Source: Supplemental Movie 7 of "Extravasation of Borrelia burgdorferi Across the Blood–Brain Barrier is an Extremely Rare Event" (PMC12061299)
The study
The authors perfuse fluorescent Borrelia burgdorferi (Bb), the Lyme disease bacterium, through 3D microvessels made by lining a 150 µm channel in type I collagen gel with human stem cell-derived endothelial cells, either non-tissue-specific (iEC) or brain-specific (iBMEC). They film how bacteria interact with the vessel wall under flow.

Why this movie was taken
It is a close view of bacteria at the wall of an iEC microvessel; no glycocalyx or TNF-α treatment is mentioned for it. Magenta is CellTracker deep red in the endothelial cells; green is GFP-labelled Bb (strain B31-A3). The cells also carry ZO-1-GFP, so faint green at the wall need not be bacterial. Single panel: lumen at top, collagen matrix (ECM) at bottom, flow to the right. The focal plane is probably equatorial (not stated for this movie). Standard conditions were 5 × 10⁶ Bb per mL at 1 dyne/cm². The printed clock runs from 00:00 to 09:54 (mm:ss), about 2 s per distinct frame. Scale bar 20 µm.

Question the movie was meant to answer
What does a bacterium do when it meets the endothelial wall under flow, where does it go, and over what time?

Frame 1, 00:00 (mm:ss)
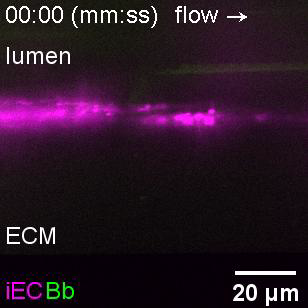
The system is a small artificial vessel wall: a single layer of iECs lining a channel in type I collagen, with flowing medium on one side and matrix on the other. The endothelium normally holds this boundary through cell-cell junctions, and shear drags on anything that touches it. *Borrelia burgdorferi* is a thin spirochete, typically 10-20 µm long, that swims by turning flagella inside its periplasm. In mouse vessels it tethers to and drags along endothelium under flow, and sometimes escapes across it (PMC2408724). The experiment asks whether a bacterium meeting this wall is swept on, holds, moves along it or passes into the collagen, and how quickly.

At the start, the endothelium is seen edge-on. CellTracker marks a thick iEC body upstream and a thinner granular iEC body next to it, with a short dim interval between them and a much fainter layer farther downstream. The dim stretches are probably thin cell margins or uneven dye, so they are not evidence of gaps. No bacterium is sharply resolved on the wall or in the matrix, but a faint upright GFP haze stands on the luminal side of the dim interval and could be a spirochete lying out of focus. Another is probably passing in the lumen, roughly 10-15 µm off the wall: its GFP streak runs parallel to flow for about 50 µm, longer than a cell, as expected if it is carried along during the exposure. At 1 dyne/cm², fluid there should move at about 1 mm/s or more, far faster than a spirochete swims.

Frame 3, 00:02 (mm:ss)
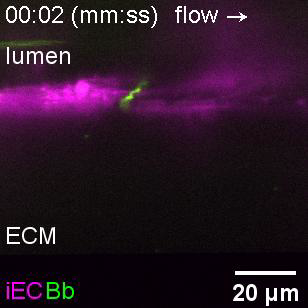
One *Borrelia* is now held at the endothelial wall instead of being swept past. The spirochete lies obliquely at the downstream edge of the thick iEC body, with its upstream end within the depth of the cell layer and its other end reaching downstream toward the lumen. It stays there from 00:01 to 00:02, although fluid a few micrometres off the wall should travel hundreds of micrometres in that second, so something is anchoring it, probably adhesins or a lower end wedged at a cell margin. A junction there is plausible but unproven.

About 13 µm of the cell is resolved, and its zigzag shape fits the flat wave that the periplasmic flagella impose. The endothelium's appearance also changed abruptly, suggesting a focus shift, so the bacterium may have been attached already. Its lower end does not yet show penetration into collagen. Another bacterium, probably, streaks through the lumen about 14 µm off the wall, so flow continues.

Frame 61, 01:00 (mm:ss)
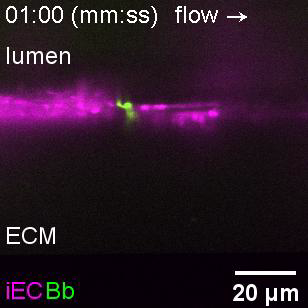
The spirochete has stayed at one site for almost a minute and turned from leaning downstream into the lumen to lying across the endothelial layer. By 00:12 a dim lower part trails toward the basal face. From 00:28 its resolved length sits within the layer's depth, between the thick upstream iEC and the granular downstream iEC. This makes a cell-cell margin more likely, though without a resolved junction an indentation in one cell remains possible. Between 00:10 and 00:28 the focus sweeps through the wall and back, so the deeper, stretched look at 00:21 is another section of the same held cell, not clear penetration.

The body holds almost the same pose from 00:31 to 00:50, then its luminal end begins to bend upstream at 00:52, while the iEC outlines are still steady. A small focus change at 00:54 makes this hook look sharper by 01:00. Other bacteria still streak past, and drag alone would push a free end downstream, so this end is probably sheltered or held while flagellar motors flex the cell. This could be early transmigration, but the dim lower part does not clearly enter collagen.

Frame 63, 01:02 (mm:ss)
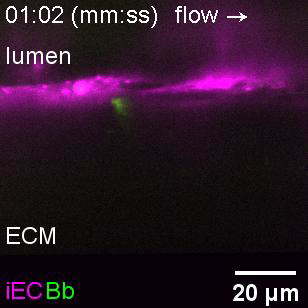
The spirochete stays anchored through the first second, holding its bent pose across the endothelial layer while another bacterium, probably, streaks through the lumen about 15 µm off the wall. By 01:02 its GFP is dimmer. What remains is mostly the hooked luminal end, blurred but at nearly the same place, with a faint trail from the lower body. It appears beneath the endothelium because the wall in view has shifted, not because this end has moved.

This looks like a passage to the matrix side, but the evidence points to a focus change. The iECs take on entirely new outlines in the same second and the wall shifts about 5 µm toward the lumen, too fast for cell remodelling. Because the vessel wall curves, a blurred bacterium from another depth can seem to lie beneath the wall now in focus. The hook probably lies nearest in depth to this plane, so the bacterium is tilted through the wall as well as across it.

In this plane, two iECs taper toward each other near the bacterium, consistent with a nearby cell margin, though no junction is resolved.

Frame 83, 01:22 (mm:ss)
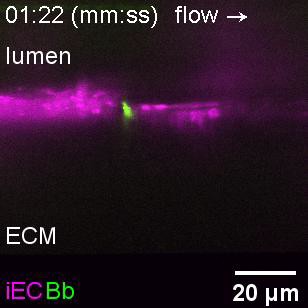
The spirochete is still lodged within the endothelial layer, and it straightens at the luminal side just as a dim lower part appears beneath the cells. By 01:05 the earlier iEC outlines are back and the bacterium is sharp between the upstream and downstream cells, so its apparent position beneath the wall at 01:02 was a focus effect, not a completed crossing. The hook pointing upstream is present until 01:10, folds away from 01:11 and is gone by 01:13, leaving the body nearly upright.

From 01:13 to 01:16 a faint GFP tail builds up under the cells, then stays until about 01:21, trailing several micrometres past the basal edge as out-of-focus blur. From 01:07 to 01:20 the iEC outlines hold steady, so refocusing doesn't explain the paired change. A short inward slide, with the luminal end drawn in as the lower end emerges, is probable, although tilting could mimic part of it. Flagellar motors probably drive this, since other bacteria still streak through the lumen and drag alone would push the free end downstream.

At 01:22 the bright part is about 6 µm long, but a slight focus change accompanies that shorter look. The site between the two iEC bodies still suggests a cell margin; neither an open junction nor clear entry into collagen is resolved.

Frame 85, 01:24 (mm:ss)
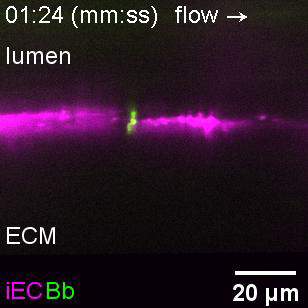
The spirochete now spans most of the endothelial layer's thickness at the same site, the clearest sign so far that it is inserted between two iECs rather than lying on top of them. By 01:24 about 7 µm of its body is sharp as an upright zigzag, with a faint tip toward the lumen. It crosses the level of the downstream cell's thin upstream margin, with part on each side. The lower portion was only a dim tail at 01:22-01:23, so that tail was probably real body lying out of focus.

This is not evidence of a two-second advance: the wall appears about 4 µm closer to the matrix, the bacterium shifts with it, and the iEC outlines change again, so the focal plane has probably moved. The kinks fit the flat wave set by the periplasmic flagella. Another bacterium streaks by about 17 µm off the wall at 01:23, so the anchor still holds under flow. The lower end reaches roughly the basal edge, but entry into collagen remains unproven.

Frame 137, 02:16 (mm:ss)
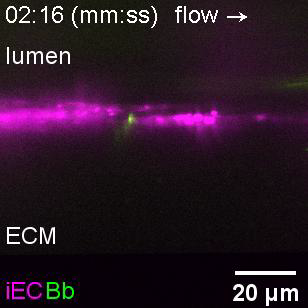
The spirochete is probably working its way through the endothelial layer toward the collagen, slowly and tail-out-of-focus. From 01:41 to 02:16 the iECs keep nearly the same outlines, so unlike the earlier jumps, a focus shift cannot easily explain the change. In that time the bacterium loses its faint luminal tip, its bright part shrinks to about 3-4 µm, and a dim tail slants upstream beneath the basal edge of the cells, reaching roughly 6-7 µm below the bright part.

The remaining bright end lies under a thin, beaded iEC strand, which may be a cell margin overlapping the neighbouring cell. That would fit a route between cells, though no junction is resolved. Withdrawal of a few micrometres in half a minute is far slower than free swimming, as expected if the flagella push against tight confinement. Bleaching could dim the body but would not extend the tail; tilting out of the plane could still mimic part of this. Other bacteria keep streaking past, so flow continues, and complete crossing is not shown.

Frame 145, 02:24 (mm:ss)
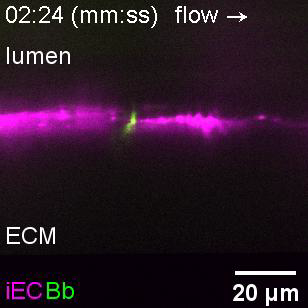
The spirochete is still inserted across the endothelial layer, with its body slanting from near the luminal face down and upstream toward the collagen. From 02:16 to 02:21 its GFP blurs and fades while the iEC outlines drift. By 02:23 the iECs have changed outline abruptly and the bacterium is sharp again, so this is mainly refocusing, not a sudden movement.

The iECs now look almost as they did in the same plane near 01:37, which allows a fairer comparison. A faint luminal tip is visible again and the upper end is only about 1 µm deeper than it was then, so most of the shortening up to 02:16 was focus or tilt. The dim tail, however, is stronger and longer below the cells than at 01:37, so a small net inward slide remains likely.

At 02:24 about 7 µm of kinked body is sharp, crossing the level of the downstream iEC's thin margin. This strengthens the case for a route between two cells, although the thick upstream iEC reaches nearly as deep and the junction is unresolved. Other bacteria streak past until at least 02:21, so it remains held under flow. The tail may be entering collagen, but full crossing has not occurred.

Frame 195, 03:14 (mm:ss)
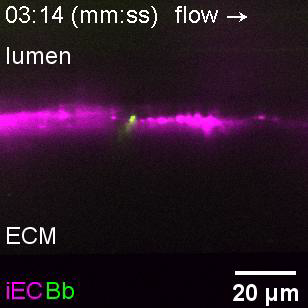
The spirochete stays held across the endothelial layer, sinking by little more than a micrometre in 48 seconds. With the iEC outlines almost fixed from 02:24 to 03:12, its upper end is steady to about 02:49, then lies 1-1.5 µm deeper by about 03:03, and its lower bright end shifts about 1 µm the same way. That is close to the wobble of a flexing cell, so it supports at most a very slow slide against a tight passage.

The compact spot at 03:14 isn't a further step. The body is still a slanted segment of about 7 µm at 03:12. It shrinks to the spot at 03:13, exactly when the iEC outlines change to another plane, so at least part of that shortening is focus; at 03:14 the outlines are back but the lower body is still blurred, which fits a brief tilt.

The dim lower body slants upstream below the cells' basal level, probably into collagen, but its far end doesn't clearly advance. Luminal streaks at 02:41 and 02:57 suggest flow continues. The hold against flow has now lasted more than three minutes and crossing remains incomplete.

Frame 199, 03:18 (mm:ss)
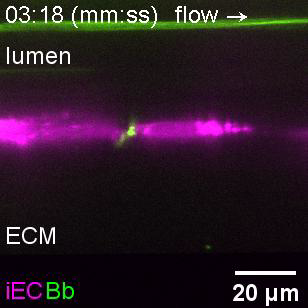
The spirochete still spans the endothelial layer, with one end at the luminal face and the other just past the basal face. Between 03:14 and 03:18 the iECs change outline and the wall appears about 4 µm closer to the matrix, so the focal plane has moved. The faint luminal tip is visible again, which confirms that the compact spot at 03:14 was not withdrawal of the luminal end.

From 03:15 to 03:18 the dim lower part sharpens into a kinked segment reaching about 2 µm below the neighbouring cells' basal edge. The focus is still settling over these seconds, so this isn't proof of advance, but it shows that the earlier dim tail was real body lying in this other plane. The bacterium is therefore tilted through depth as well as across the layer. It sits in the dim interval between two iECs, again favouring a cell margin. Luminal streaks about 16 and 31 µm off the wall show flow continues. A GFP speck only 1-2 µm across jitters deep in the matrix; it is too compact to read as a whole spirochete, and its identity is unresolved.

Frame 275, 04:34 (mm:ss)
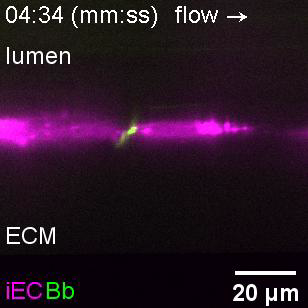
The spirochete has stalled partway through the endothelial layer, making no measurable progress toward the collagen in 76 seconds. This is the cleanest test so far, because the iEC outlines stay almost fixed and focus therefore changes little. Throughout, the faint tip stays at the luminal face and the lower end stays about 2 µm below the basal edge, both to within about half a micrometre. Even a slide as slow as 0.03 µm/s would have carried it about 2 µm, so there is no steady inward movement here.

The bacterium isn't rigid: its bright middle changes from two stacked kinks to a slanted segment by 04:34. The flat wave is probably turning or flexing in place, its thrust balanced by adhesion, a tight cell margin or dense collagen. Luminal streaks continue, several within about 10 µm of the wall, so the hold resists flow.

The speck deep in the matrix wanders over roughly 10 µm, changing direction from second to second, and is lost shortly after 04:04. It stays a compact dot, unlike the kinked rod held in the wall, so a drifting particle or fragment is more likely than a swimming bacterium.

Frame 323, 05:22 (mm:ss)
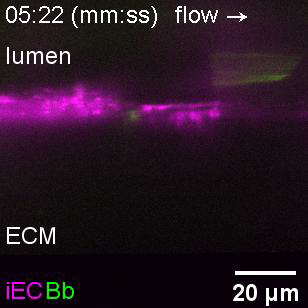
The spirochete stays stalled and flexing in the endothelial layer, so the hold has now lasted more than five minutes. Its bright middle alternates between a slant and a compact kink, while the lower end stays just past the basal edge. Flagellar motors are probably still turning the flat wave without net advance.

After 05:09 the focus sweeps through depth twice and gives rough sections of the cell. At 05:11-05:12 the body is a sharp zigzag lying between CellTracker-marked cytoplasm on both sides. At 05:13-05:14 it is out of focus, at 05:15-05:20 it is sharp again at the same site and with its lower end at the same depth, and by 05:22 only a blurred GFP patch remains in the interval between the iECs. This isn't evidence of crossing or detachment: the iECs take on new outlines each time, and the wall ends up 7-9 µm nearer the lumen. The patch is probably the same bacterium out of focus.

Another bacterium in the lumen paints a band about 10 µm wide and 25-30 µm long. It was probably lying across the flow as it was swept past, as expected for a cell tumbling in shear.

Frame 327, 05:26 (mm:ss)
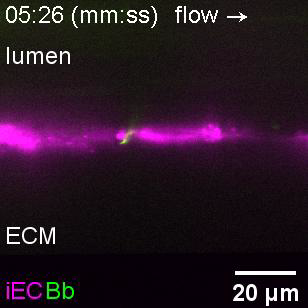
The spirochete is still lodged between two iECs, confirming that the blurred patch at 05:22 was this bacterium out of focus rather than one that had crossed or detached. The iECs change outline every second and the wall ends about 9 µm nearer the matrix, so the focus is probably sweeping through depth. That makes these views rough optical sections of one held cell, not four seconds of travel.

A compact upper kink with a dim tail sharpens first, at 05:23, then a more upright body, and by 05:26 a slanted segment of about 6 µm ending near the basal edge. The body is therefore probably tilted through depth, which could explain how its ends appeared and vanished earlier.

CellTracker-marked cytoplasm now flanks the bacterium closely on both sides, strengthening the case for a cell margin, though no junction is resolved. A faint haze above may be its luminal end. Luminal streaks at 05:25 show flow continues; entry into collagen remains unproven.

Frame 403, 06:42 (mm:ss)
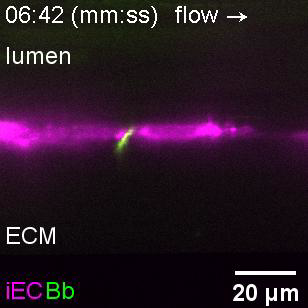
The spirochete's lower end pulls back and then reaches further into the basal side in a short step, after minutes of stalling. Until 05:50 its body ends near the basal face, with a faint haze toward the lumen. The lower end shortens by about 2 µm by 05:54, returns by 06:01, and by 06:06 lies 2-3 µm deeper than before, slanting upstream. The iEC outlines stay almost unchanged throughout, so a focus shift can't easily explain this.

The bright upper end barely moves during the step; only the luminal haze recedes, by about a micrometre by 06:17. The change is therefore partly a slide and partly a hidden lower segment swinging into view. Back-and-forth movement with the body gripped partway is known from *Borrelia* escaping mouse venules (PMC2408724), and a similar pull-back and re-aiming is a reasonable guess here.

It then holds this pose to 06:42: the resolved upper end sits just within the layer, and a blurred tail reaches beyond the cells' basal edge. This strengthens the case for collagen entry, but crossing is incomplete. Luminal streaks at 06:17 and 06:29 show flow continues.

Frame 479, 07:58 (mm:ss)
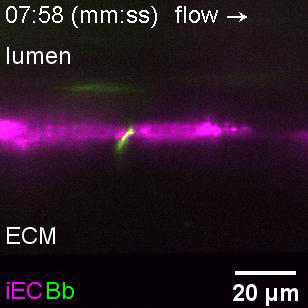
The spirochete has stalled again, held between the two iECs with its lower part probably lodged at or just inside the collagen. Over these 76 seconds the iEC outlines barely change, so focus is steady, and the lower end stays about 3-4 µm below the cells' basal edge. It has therefore kept the depth gained around 06:04, which modestly favours a real inward step, although a lasting tilt could look the same.

Only the upper end visibly moves. It bends downstream at 07:07 and 07:20, forms a compact kink by 07:33, is straighter at 07:45 and kinks again by 07:58, while the lower part keeps its upstream slant. Reversible bending points to flagellar motors still working against a grip on the lower body, from tight cell margins, adhesins or collagen fibres; steady drag alone wouldn't produce it.

Luminal streaks, one about 11 µm off the wall at 07:58, show flow continues. After nearly eight minutes, crossing is still incomplete.

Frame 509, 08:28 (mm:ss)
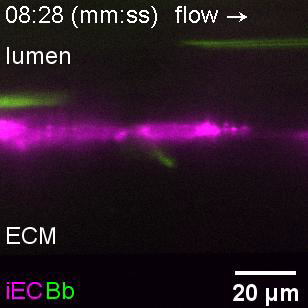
The spirochete now pulls its upper end out of the endothelial layer and turns downstream beneath it, so most of its body has very probably entered the collagen. At 08:10-08:15 it first backs up about 1 µm, its upper end lengthening and hooking toward the downstream iEC. From 08:16 to 08:19 that end slides down along the body's own slant at about 2 µm/s, while the lower bright end stays in place. GFP appears beneath the downstream iEC at 08:18-08:19, and by 08:20 the front lies there, about 6 µm below the basal face. The iEC outlines barely change, so a focus jump can't explain this.

The body probably runs around a bend that lies out of plane, its rear following its front. Luminal flow should be weak in the gel, so swimming is likelier than drag. In mouse venules, too, escaping *Borrelia* moved back and forth slowly before a rapid final phase (PMC2408724).

The front then makes no headway to 08:28, perhaps caught among collagen fibres, and faint GFP still trails toward the crossing site, so the rear may remain held there. The neighbouring iECs do not retract, and a narrow dim notch stays between them where the body had been.

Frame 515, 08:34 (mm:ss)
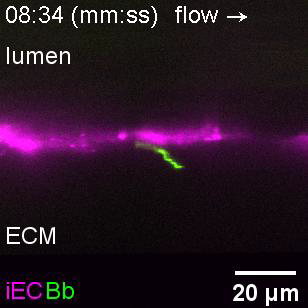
The spirochete is now mostly in the collagen and nearly stationary, with its trailing end still close to where it crossed. Its GFP blurs and almost disappears at 08:29-08:30, then returns sharply from 08:31. The iECs change outline and the wall shifts at the same times, so the focal plane probably moved and the bacterium did not leave and return.

The sharper view resolves about 10 µm of kinked body beneath the downstream iEC, its leading end about 8 µm below the basal face, plus a dimmer tail of about 7 µm. Together these approach a full *Borrelia* length, and no luminal end is seen, which supports passage through the endothelium. The tail still touches the basal edge near the dim interval between cells, so that end could still be gripped by the cell margin or basal adhesions.

From 08:32 to 08:34 the bacterium barely advances, probably held there or by collagen fibres, while luminal streaks show that flow continues.

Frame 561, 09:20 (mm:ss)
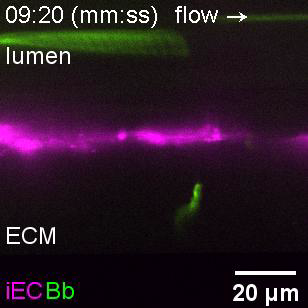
The spirochete has now crossed the endothelium completely and moves in the collagen in bursts, pauses and at least one reversal. Its tail stays at the basal edge of the iECs until 08:42 and is clear of it by 08:45. In that burst the front travels about 14 µm in five seconds, nearly 3 µm/s, then stops from 08:47 to 08:54. The tail follows about 5 µm by 08:56, rests, and slides another 6 µm deeper by 09:12.

From 09:13 to 09:17 the bacterium backs up: its rear end returns about 7 µm toward the endothelium, coming out downstream of its earlier line, and more of the body comes into view. By 09:20 it has gone forward again by about 6 µm. The iEC outlines barely change, so focus drift doesn't explain this. Passive drift would not go both ways, so the flagellar motors probably reversed.

Until the reversal, the bend stays at nearly the same place in the gel while the trailing part slides down to it, as if the body were threading between collagen fibres. At 09:20 the trailing end lies about 13 µm below the endothelium, and the dim leading part probably tilts out of plane. Luminal streaks show continuing flow. The dim notch at the crossing site is unchanged, so neither a widening gap nor resealing is seen.

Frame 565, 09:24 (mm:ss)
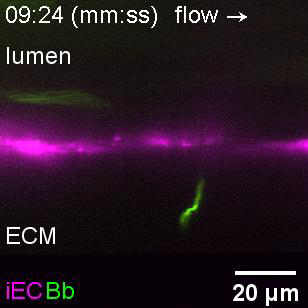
The spirochete, clear of the endothelium, probably backs up a second time and then goes forward again. From 09:21 to 09:23 its rear end moves about 6 µm toward the endothelium along the same line as in the reversal at 09:13-09:17, and by 09:24 it has returned about 5 µm. The leading end gains about 3 µm between 09:23 and 09:24. Motor reversals while the front searches for a passage between collagen fibres would produce this.

The iECs change outline and the wall shifts about 1-2 µm toward the matrix, so the focus moves in these seconds and contributes to which part is sharp. It is unlikely to be the whole cause, because the rear end was already bright at 09:20 and the earlier reversal followed the same path in steady focus.

At 09:23 about 17 µm of body is resolved, close to a full *Borrelia* length, with its upper end about 6-7 µm below the cells' basal edge. The visible gap still supports complete crossing. Luminal streaks about 15 µm off the wall show that flow continues.

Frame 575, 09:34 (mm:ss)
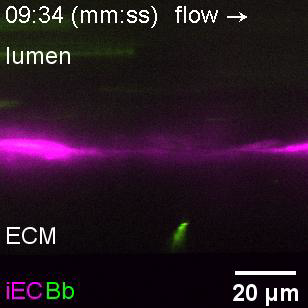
The spirochete swims forward and goes deeper into the collagen, again in a burst followed by slower movement. Between 09:24 and 09:26 its trailing end slides about 6-7 µm, roughly 3 µm/s, down to where the bend had been, while the iEC outlines hold steady. The tail following the path already taken by the front strengthens the idea that the flagella thread the body through a curved channel between collagen fibres. This time no back-up follows.

The trailing end moves about 2 µm further by 09:27, then only about 2 µm more by 09:32. The body blurs and nearly fades at 09:31 as the iEC outlines shift slightly, so it has probably tilted or moved out of focus, not dispersed or died. It is sharp again at 09:34, when the iECs show a different plane, so the bacterium probably travels through depth as well as away from the wall.

Its trailing end now lies about 20 µm below the endothelium, and its front reaches the edge of the imaged field. Luminal streaks show flow continues.

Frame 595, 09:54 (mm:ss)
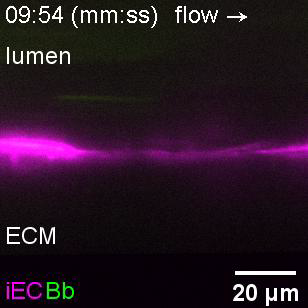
The spirochete swims on through the collagen and out of view, leaving the endothelium behind. Its kinked trailing part holds almost still from 09:37 to 09:43. The rear end then slides about 5 µm deeper by 09:45, nearly 3 µm/s, until only a short piece remains at the edge of the imaged field. The iEC outlines hold steady through this slide, so the departure is seen directly and is not a focus effect. The last faint GFP patch dims at 09:46-09:47, when the plane does change slightly, and is gone by 09:48. It does not come back before the end.

For this one bacterium, the endothelium was the slow step: about 8.7 minutes held there, then one minute of bursts, pauses and reversals in collagen. Luminal streaks show continuing flow. Junctions were never resolved. The dim notch between the two iECs favours a between-cell route, and in mouse venules most escaping *Borrelia* left at junctions (PMC2408724), but cultured human endothelium supports passage through cells (PMC11792520). The route here therefore remains probable, not proven.

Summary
The iEC layer separates flowing medium from collagen, and a motile *Borrelia* gets through it while the others seen in the lumen streak past. One spirochete is held at the wall from 00:01, probably by adhesins or by wedging at a cell margin. At 01:10-01:16 its luminal hook folds away as a dim lower part appears beneath the cells, and by 01:24 it stands across the layer between two iECs. It then stays at that site for minutes, flexing with little net advance: compared in matching focal planes its upper end sinks only 2-3 µm between 01:37 and 03:12, and it is steady from 03:18 to 04:34. Thrust is probably balanced by adhesion or confinement. Its lower end pulls back and then reaches 2-3 µm deeper around 06:00-06:06.

At 08:16-08:20 the upper end slides out of the layer and the front turns up beneath the downstream iEC. The tail stays at the basal edge until 08:42 and is clear by 08:45. In collagen the spirochete moves in bursts near 3 µm/s, pauses, backs up by about 7 µm at 09:13-09:17 and probably again at 09:21-09:23, lies about 20 µm below the endothelium by 09:34, and is gone by 09:48. Focus shifts produced many apparent jumps. A narrow dim notch stays between the iECs at the crossing site, with no sign of widening or resealing.

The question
The movie answers this clearly for one bacterium's fate and timing, and only partly for its route. A *Borrelia* that meets the wall can hold against flow, insert across the endothelium, cross into collagen and swim away. Frames from 01:24 to 08:15 show the long hold, 08:16-08:20 most of the body emerging, 08:42-08:45 the tail coming free, and 09:24-09:47 the departure. Endothelial transit took at least 8.7 minutes, since a faint haze at 00:00 suggests the bacterium may already have been there; visible travel in collagen took about one minute. This is close to the 10.8-minute average for escape from mouse venules (PMC2408724). Insertion is not the only outcome: in Supplemental Movie 6 of the same study a spirochete lies along the luminal face, is dragged downstream and detaches. The position between two iEC bodies favours a between-cell route, but no junction was resolved, and published evidence supports both junctional (PMC2408724) and through-cell passage (PMC11792520). One event cannot show how often this happens.

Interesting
1. Crossing was mostly waiting, then fast exit, much as in mouse venules (PMC2408724). A grip on the trailing end, a tight junction or the basal matrix could be limiting. I am confident of the long hold, not of its cause. Test: time many crossings with mutants lacking P66 integrin binding, which barely leave mouse vessels, and use BBK32 mutants, which leave normally there (PMC4686178), to separate early adhesion from passage, while imaging ZO-1 and VE-cadherin in 3D.

2. The lower body slanted upstream for minutes, yet the bacterium left heading downstream. It backed up by about 1-2 µm before the step at 06:00 and before the exit at 08:16. It may have been blocked, then re-aimed by motor reversal. The change of direction is fairly sure; search behaviour is a guess. Test: fast volumetric imaging, plus chemotaxis mutants that rarely reverse.

3. In collagen, the trailing body slid through a bend that stayed fixed, and the cell reversed before finding a way on. This suggests threading through existing pores with back-and-forth probing; I am moderately sure. Test: image fibres by confocal reflection, vary collagen density, and block host plasmin, whose precursor *Borrelia* binds (PMC3210797).

